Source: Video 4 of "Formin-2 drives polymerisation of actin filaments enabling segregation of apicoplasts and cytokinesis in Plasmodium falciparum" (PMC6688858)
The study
The authors express an actin-binding chromobody in the malaria parasite Plasmodium falciparum, growing in human red blood cells, to see filamentous actin (F-actin) in living parasites and study what controls it.

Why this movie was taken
It is part of the basic description of F-actin across the parasite's life cycle, here around egress, when daughter parasites (merozoites) leave the host red blood cell. Synchronised schizonts (the late, multi-daughter stage) were held at a very mature stage with a reversible protein kinase G inhibitor (Compound 2 in the Results), which was washed off before filming at 37°C. No actin drug is mentioned for this movie; the exact parasite line is not stated. Left: CB-EME, the chromobody fused to Emerald (green), which binds F-actin; unbound probe can also fluoresce. Right: brightfield of the same field. One image every 5 s; the printed clock runs from 0 to 1090 s. White arrows were added by the authors. Scale bar 5 µm.

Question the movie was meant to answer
Does the distribution of the chromobody signal change around the time of egress, and if so, when and where?

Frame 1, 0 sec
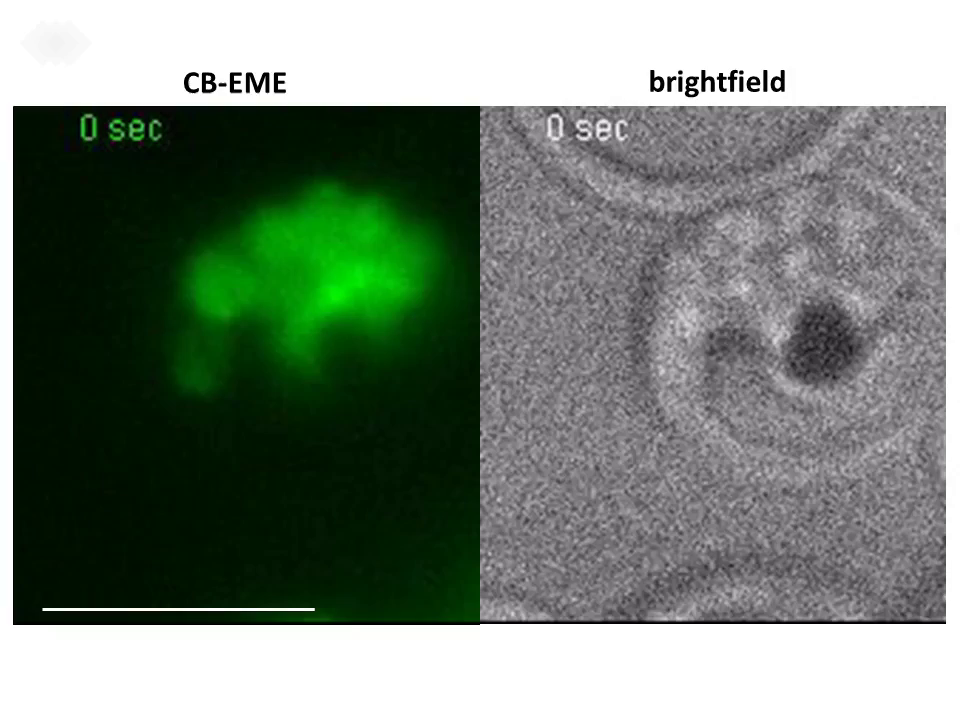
Inside one red blood cell, a *P. falciparum* schizont has reached the end of its cycle. Its daughters lie on one side of the host, around the dark haemozoin crystal left from haemoglobin digestion; the rounded lobes at the edge of the chromobody signal, just over 1 µm wide, are probably single merozoites. The host outline is still round and closed, so egress has not happened.

In other work, protein kinase G triggers release of the protease SUB1, after which the parasitophorous vacuole membrane and then the red cell membrane break. Compound 2 holds parasites just before this step, so washout should let them proceed nearly in synchrony. Merozoites need actin for invasion, where filaments work with myosin in the gliding motor. Parasite filaments are typically short and unstable, so assembly could be switched on around egress; the movie tests whether the chromobody relocates then.

At present, the chromobody fills the merozoites fairly evenly, with no distinct spot at one pole of each cell. That fits mostly unbound probe, although short, dispersed filaments would look similar. A brighter patch beside the haemozoin may be F-actin near the residual body, where daughters can remain connected, or simply overlapping merozoites in this blurred view.

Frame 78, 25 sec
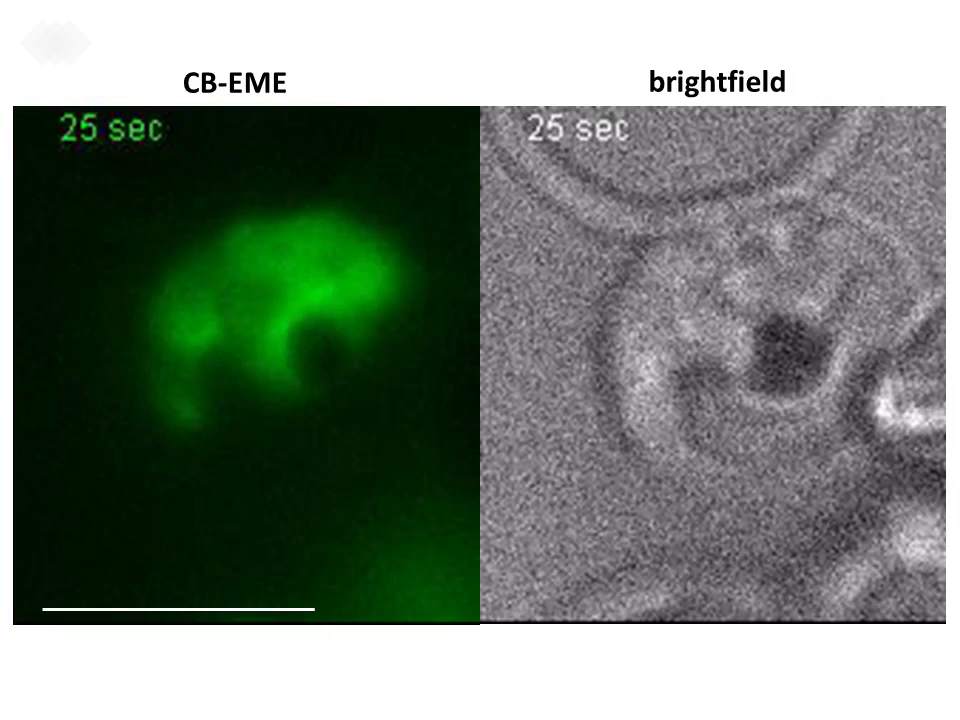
The schizont is still before egress: its merozoites stay packed together within the host cell, and neither scattering nor a chromobody spot at one merozoite pole is visible. The cluster turns slightly within the field as neighbouring cells press closer. This is probably passive jostling, because the daughters keep their arrangement.

The chromobody signal beside the haemozoin now resolves into a bright arc hugging the side of the crystal that faces the merozoites. The arc appears within the first 5 s and then persists, so a small tilt or focus change explains it better than sudden actin assembly. The dark gap is the haemozoin-filled food vacuole, which probably excludes the probe and also absorbs light. Since the arc follows the vacuole's edge, the signal is more likely in residual-body cytoplasm around it than in randomly overlapping merozoites. It may include F-actin linking the daughters, but concentrated unbound probe would look the same.

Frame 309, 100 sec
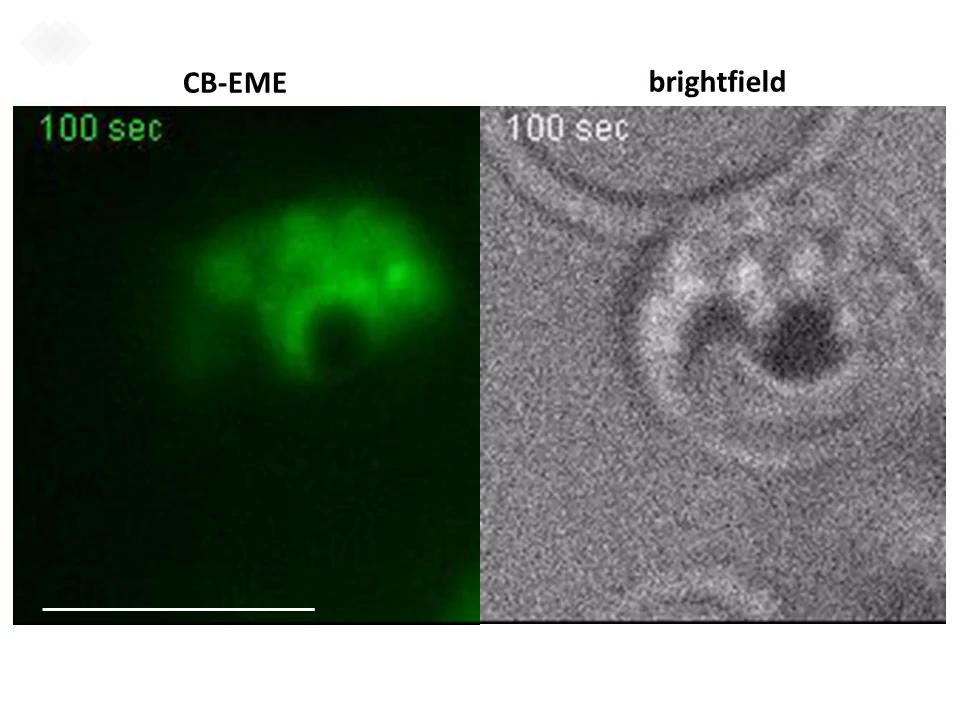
The schizont remains before egress 75 s later: its merozoites are still held on one side of a closed, round host cell, with none scattering. The cluster and haemozoin turn together while neighbouring cells drift away. The crowding suggested earlier is therefore not needed to explain the motion, and slow rolling of the whole infected cell is more likely. Rolling would also explain why the merozoites at one end of the cluster dim and blur as they leave focus.

The chromobody arc beside the haemozoin persists through this turning, which supports a real structure around the food vacuole, probably residual-body cytoplasm. Whether filaments contribute to it is still unresolved.

A compact bright spot has just appeared in the merozoites at the opposite end of the cluster. It could be F-actin gathering in one daughter, but overlap or refocusing could produce it too. As the other merozoites show no matching spot, there is no sign yet of a coordinated move of F-actin to one pole.

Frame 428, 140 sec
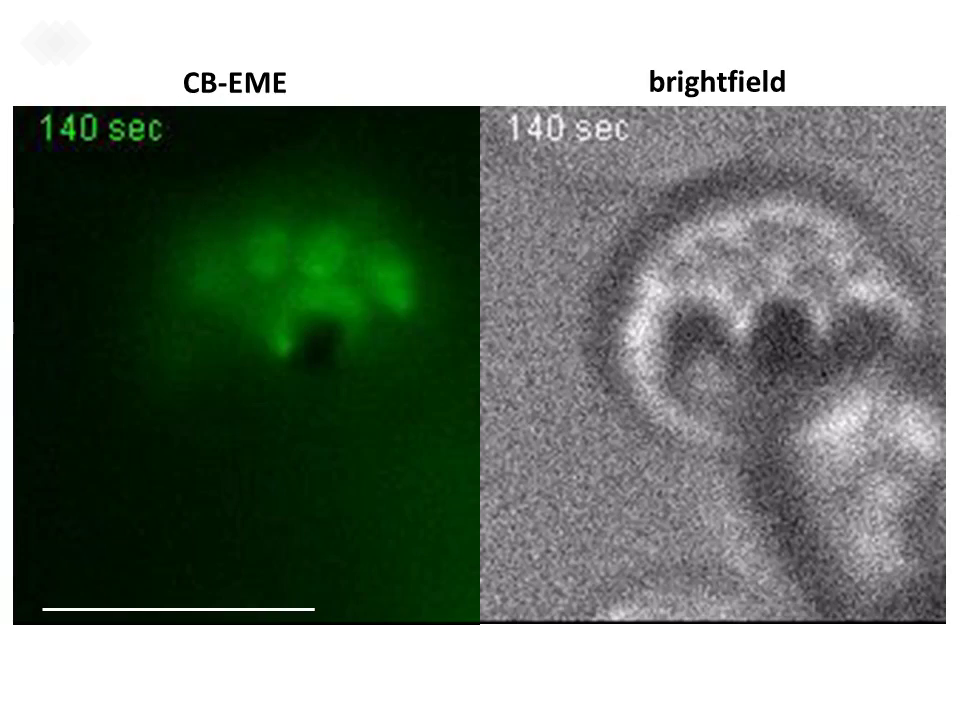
The schizont still appears to be before egress: its merozoites stay grouped around the haemozoin and none scatters, although a neighbouring cell now hides part of the host membrane. That neighbour slides in by 135 s, probably pushing or tilting the schizont. It also brings a diffuse chromobody glow, so it may be another infected cell.

The compact spot noted at 100 s stays in the same part of the cluster, relative to the food vacuole, until 120 s; it dims around 105-110 s, recovers, and fades by 125-130 s. Some twenty seconds is longer than a flicker, so one daughter may briefly hold F-actin there, although overlap of rolling merozoites could look the same. A second spot shows only at 115 s, at the cluster's outer edge, and no set of matching poles appears. A rounded, merozoite-sized patch beside the cluster sharpens and then fades, consistent with rolling.

By 140 s the chromobody signal drops across the cluster and separates into patches about the size of single merozoites, with a small bright point where the arc meets the food vacuole. Because brightfield contrast shifts sharply just beforehand, a new focal plane explains this better than probe loss or sudden F-actin assembly. Early polar relocation remains possible, but the patches would have to persist and sit at matching poles.

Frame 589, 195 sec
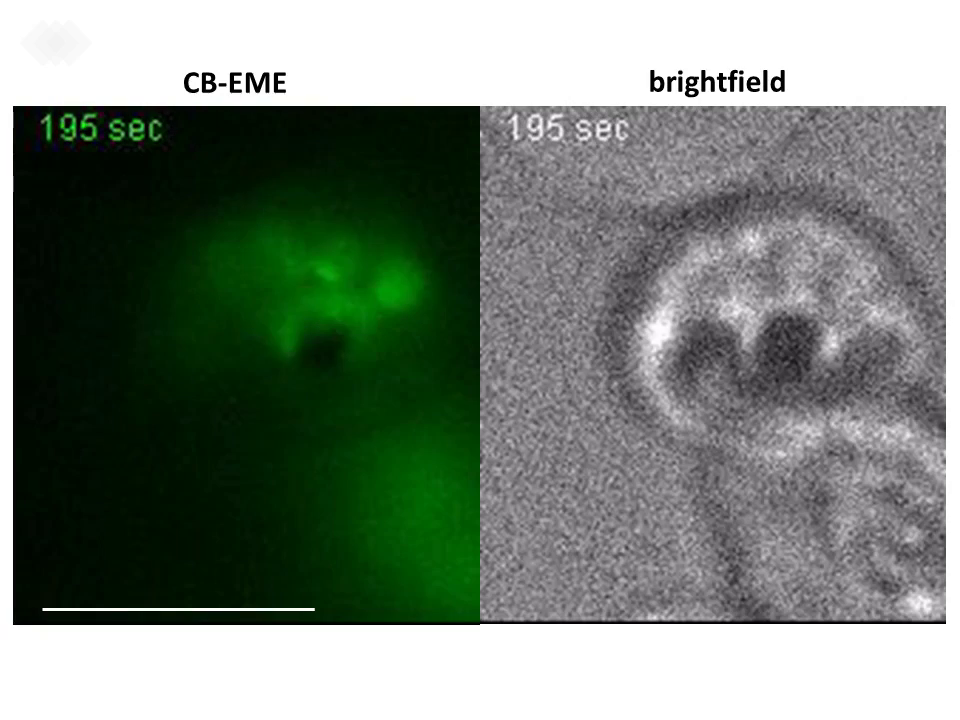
The schizont still holds its merozoites together around the haemozoin, inside a host cell whose visible outline stays round, so the membranes have probably not yet ruptured more than three minutes into filming.

The chromobody patches persist until about 185 s, so they were not a momentary flicker. Each is roughly merozoite-sized, however, and none narrows to a point at one pole, so they are better read as whole daughters filled with probe than as relocated F-actin. By 195 s this pattern has given way to a small bright spot within the cluster and one rounded bright merozoite at its edge, while daughters at the other end blur. The neighbouring cell changes position and focus at the same time, so tilting is the likelier cause, though local filament assembly in one daughter remains possible.

The signal bordering the food vacuole survives, again favouring a lasting structure there. The diffuse glow strengthens over the neighbour as it moves in, which supports it being another chromobody-expressing infected cell, out of focus.

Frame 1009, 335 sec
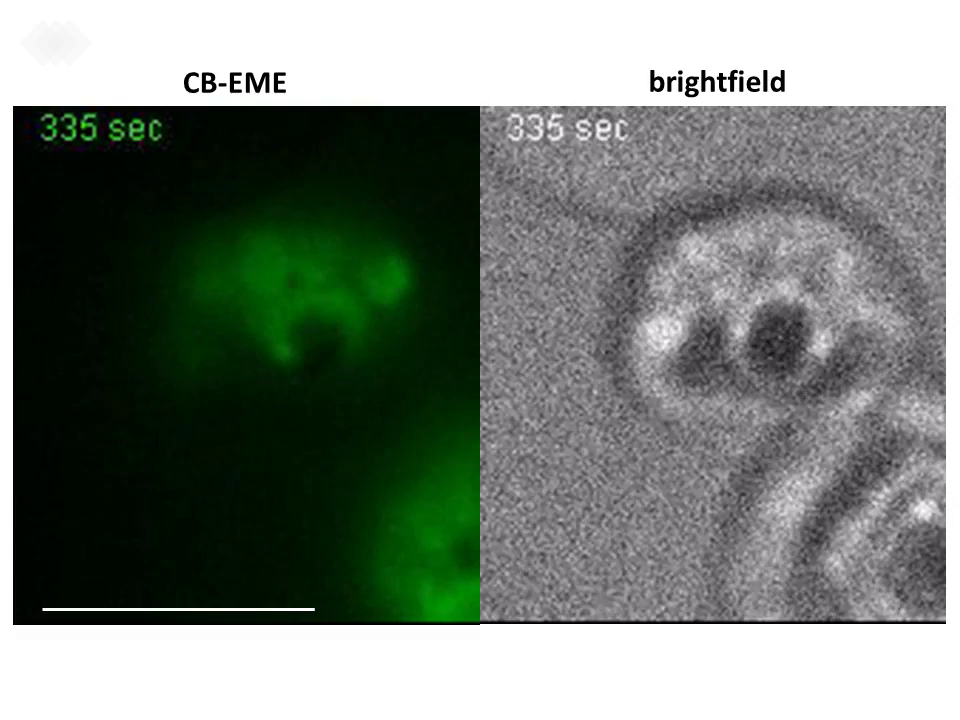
The schizont is still before egress at 335 s: its merozoites remain gathered around the haemozoin, and the visible host outline neither enlarges nor opens. In other work, Compound 2 washout is followed by minutes of protease release and processing before the membranes break, so this quiet period could hide active preparation, though the movie cannot show those steps.

The small spot seen in the cluster at 195 s is gone by 215 s, and later bright patches also shift, so it gives no support for stable filament assembly. The rounded merozoite at the cluster's edge persists but stays broadly filled with chromobody. The signal bordering the food vacuole also lasts, with a brighter end recurring beside the crystal; this fits residual-body cytoplasm, possibly with F-actin. No matching polar spots appear across the daughters.

The neighbour now shows a chromobody-free gap over its own dark, haemozoin-like body, confirming that it is another infected, chromobody-expressing cell.

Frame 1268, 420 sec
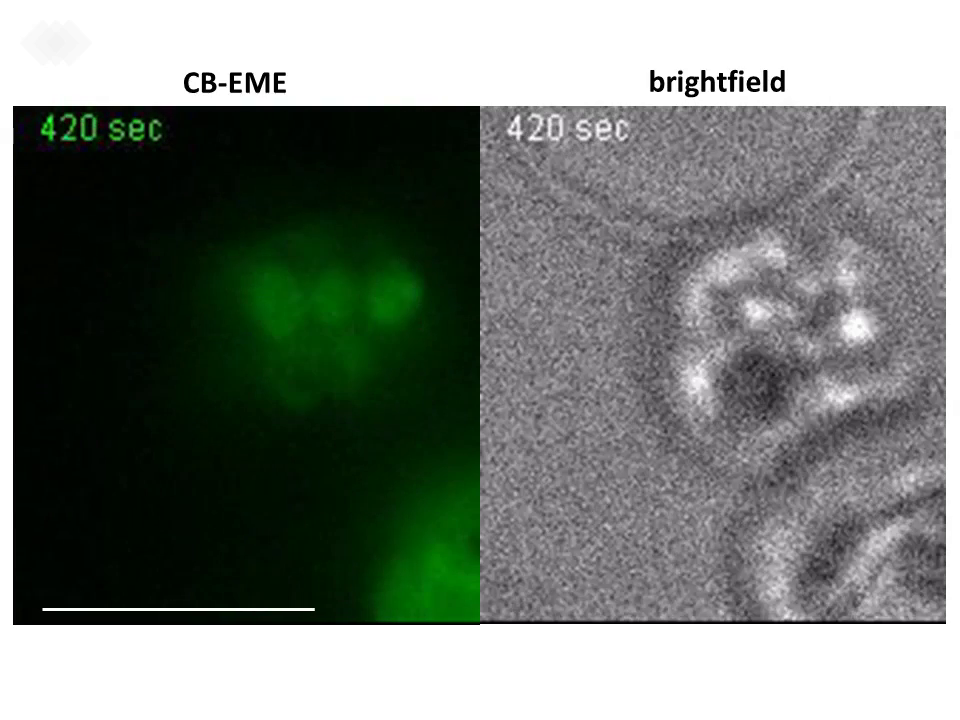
The schizont stays quiet until about 410 s, then reorganises within 10 s, the largest change so far and probably the first visible step of egress. Its host outline is still wide and round at 410 s. By 415 s the darker host area beside the haemozoin is breaking up, and by 420 s the daughters form a more compact cluster, with the outline drawn in on one side and its dark rim weaker. In other work, the vacuole rounds up and its membrane ruptures typically some 25 s later, freeing merozoites inside the host before the red cell opens [PMC13183284]. Vacuole rounding, vacuole rupture or the host collapsing around the daughters could each fit. Focus slips at 410 s, blurring this schizont and its neighbour together, but the chromobody is sharp again at 415 s, so defocus alone does not explain the change; some rolling may add to it. No merozoite has scattered.

The chromobody arc around the food vacuole is still clear at 415 s. At 420 s only a faint curved trace remains beside the daughters, so the residual-body region has probably turned or slipped out of the focal plane. The daughters now appear as separate, rounded patches a little over 1 µm wide. They look evenly filled, so merozoites are becoming distinct without visible polar relocation of F-actin.

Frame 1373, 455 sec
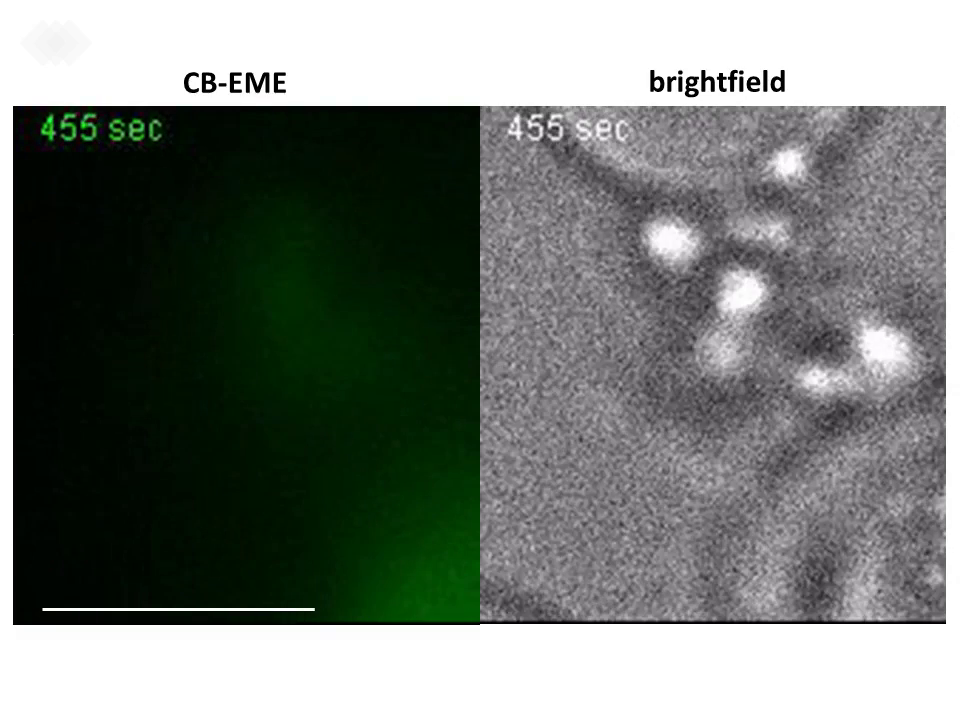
The schizont now ruptures. The host outline, drawn in to roughly 4 µm across, is still faintly visible at 425-430 s, while the merozoites round into separate bodies. It fades by 435 s, and between 450 and 455 s the daughters spread past the old host boundary, one reaching the neighbouring red cell. Minutes of quiet thus end in tens of seconds, with the fastest spread last. In other work, the opened red cell membrane curls and buckles, helping to disperse the merozoites [PMC11731718], and egress proceeds without parasite actin [PMC5557482] or a working motor [PMC6030552]. This dispersal therefore probably needs no parasite motility.

By 425-430 s chromobody forms a complete ring around the haemozoin, so the residual-body region survives this far intact.

At 435 s chromobody in two merozoites narrows from patches over 1 µm wide to compact spots about 0.7-0.9 µm wide. Both stay in place to 450 s, before the daughters scatter, while the rest of the cluster blurs. Defocus alone would broaden a signal, so these are probably real compact pools, perhaps F-actin foci forming at release. Because the focal plane shifts between 430 and 435 s, they could also have been present earlier but out of view. At 455 s everything fades to haze, which defocus explains better than probe loss.

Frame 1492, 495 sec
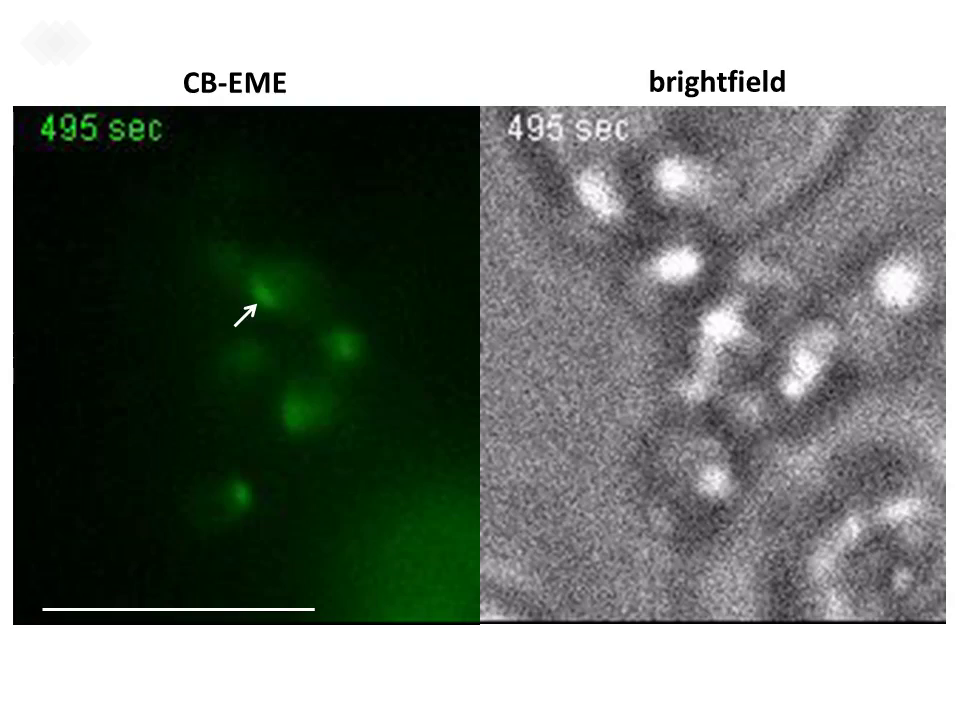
The freed merozoites now show what was missing in most of them inside the schizont: chromobody concentrated at one side of several separate cells, the best evidence so far for polar F-actin. As the 455 s haze clears, two compact signals reappear at 460 s within about 0.1 µm of where the 435-450 s spots lay, so those spots were probably the start of this pattern. By 465 s the first foci about 0.6 µm wide are distinct, and by 475 s four are. At 495 s foci narrower than a merozoite, including the arrowed one, sit off-centre with a dimmer cell body beside them. An end-on view would not easily give that asymmetry, and recurrence across several daughters makes random overlap less likely.

Filaments gathering at one pole could prepare the actin-myosin motor for invasion. In other work, stabilising actin with jasplakinolide enriches F-actin label at the apex and beneath the membrane of free merozoites [PMC3289632], but without an apical marker the pole here is unidentified. Crowding of unbound probe is also not excluded.

Dispersal slows after the initial burst. Merozoites shift and turn, some beside a neighbouring red cell, but no entry is visible. Several have no distinct focus, perhaps because they lie out of focus.

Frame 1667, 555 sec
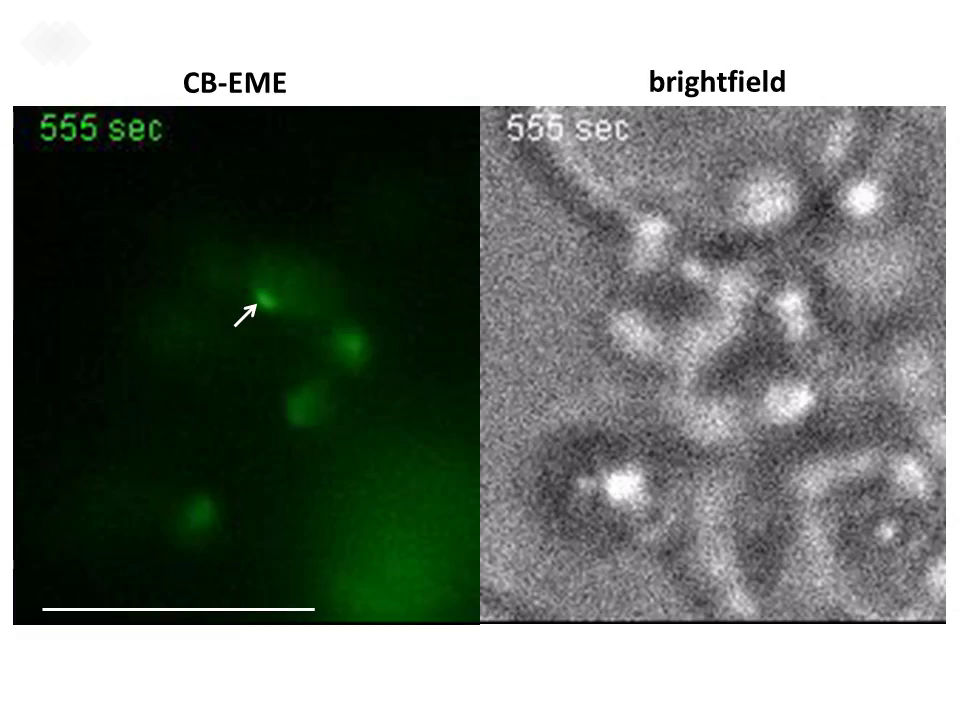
The freed merozoites keep their polarised chromobody for another minute, which strengthens the case for a lasting F-actin pool at one pole. The arrowed focus, under 0.5 µm wide, stays on the same side of its dimmer cell body. It weakens around 525 s and returns by 535-545 s, so slight tilting is likelier than disassembly and regrowth, though filament turnover could contribute. A neighbouring merozoite also keeps a concentrated signal, while a third stays brighter on one side but looks broader by 545-555 s. The lowest one loses its sharp focus as it drifts and turns, probably by changing orientation or focus.

The fluorescent merozoites near the arrow barely travel, so polar F-actin does not by itself mean gliding; adhesion or membrane remnants may hold them. In brightfield, a merozoite-sized body sits at a red cell's edge from about 525 s, but neither membrane deformation nor entry is evident. The neighbouring schizont keeps its diffuse glow and shows no sign of rupture.

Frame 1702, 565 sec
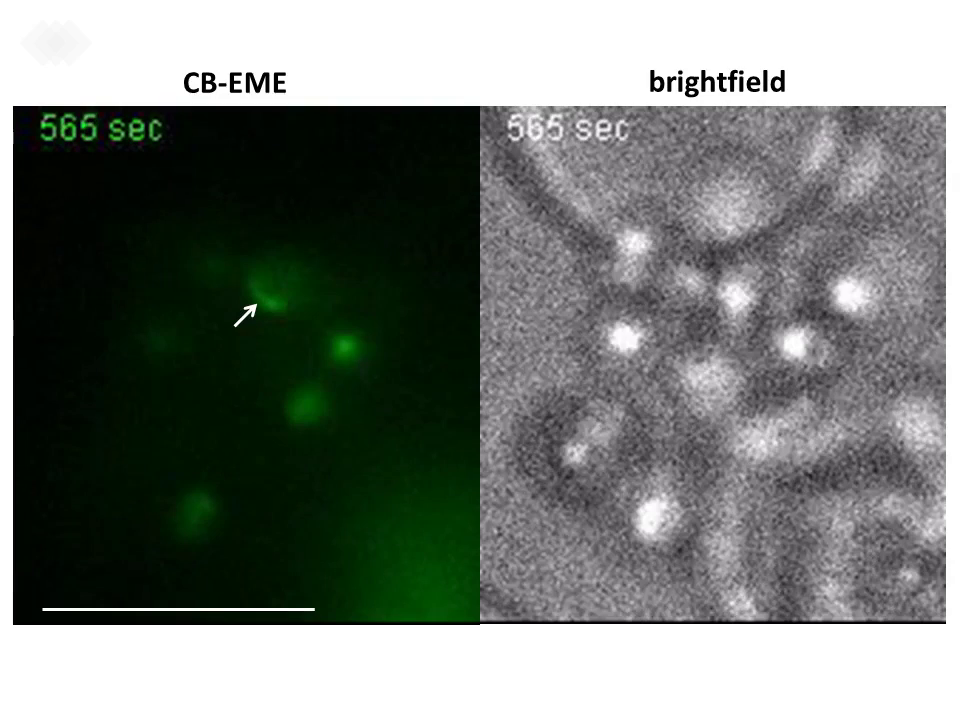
The freed merozoites stay where they are and keep their chromobody polarised, but the F-actin pool now shows more of its shape. The arrowed focus broadens within 5 s into a short crescent, roughly 0.7 µm long, along the same edge of its dimmer cell body. This looks more like a cap of filaments beneath the membrane at one pole than a single point, though turning of the merozoite would expose a different profile of an unchanged pool.

The next merozoite's signal tightens to a compact, nearly central spot, as a polar focus tipped toward the viewer would appear; assembly or sharper focus could do the same. The other two remain diffuse.

Several merozoite-sized bodies become sharply refractile in brightfield at 565 s, some roughly matching chromobody-positive cells. Because those signals barely move, refocusing and passive turning explain this better than gliding. No red cell entry is visible.

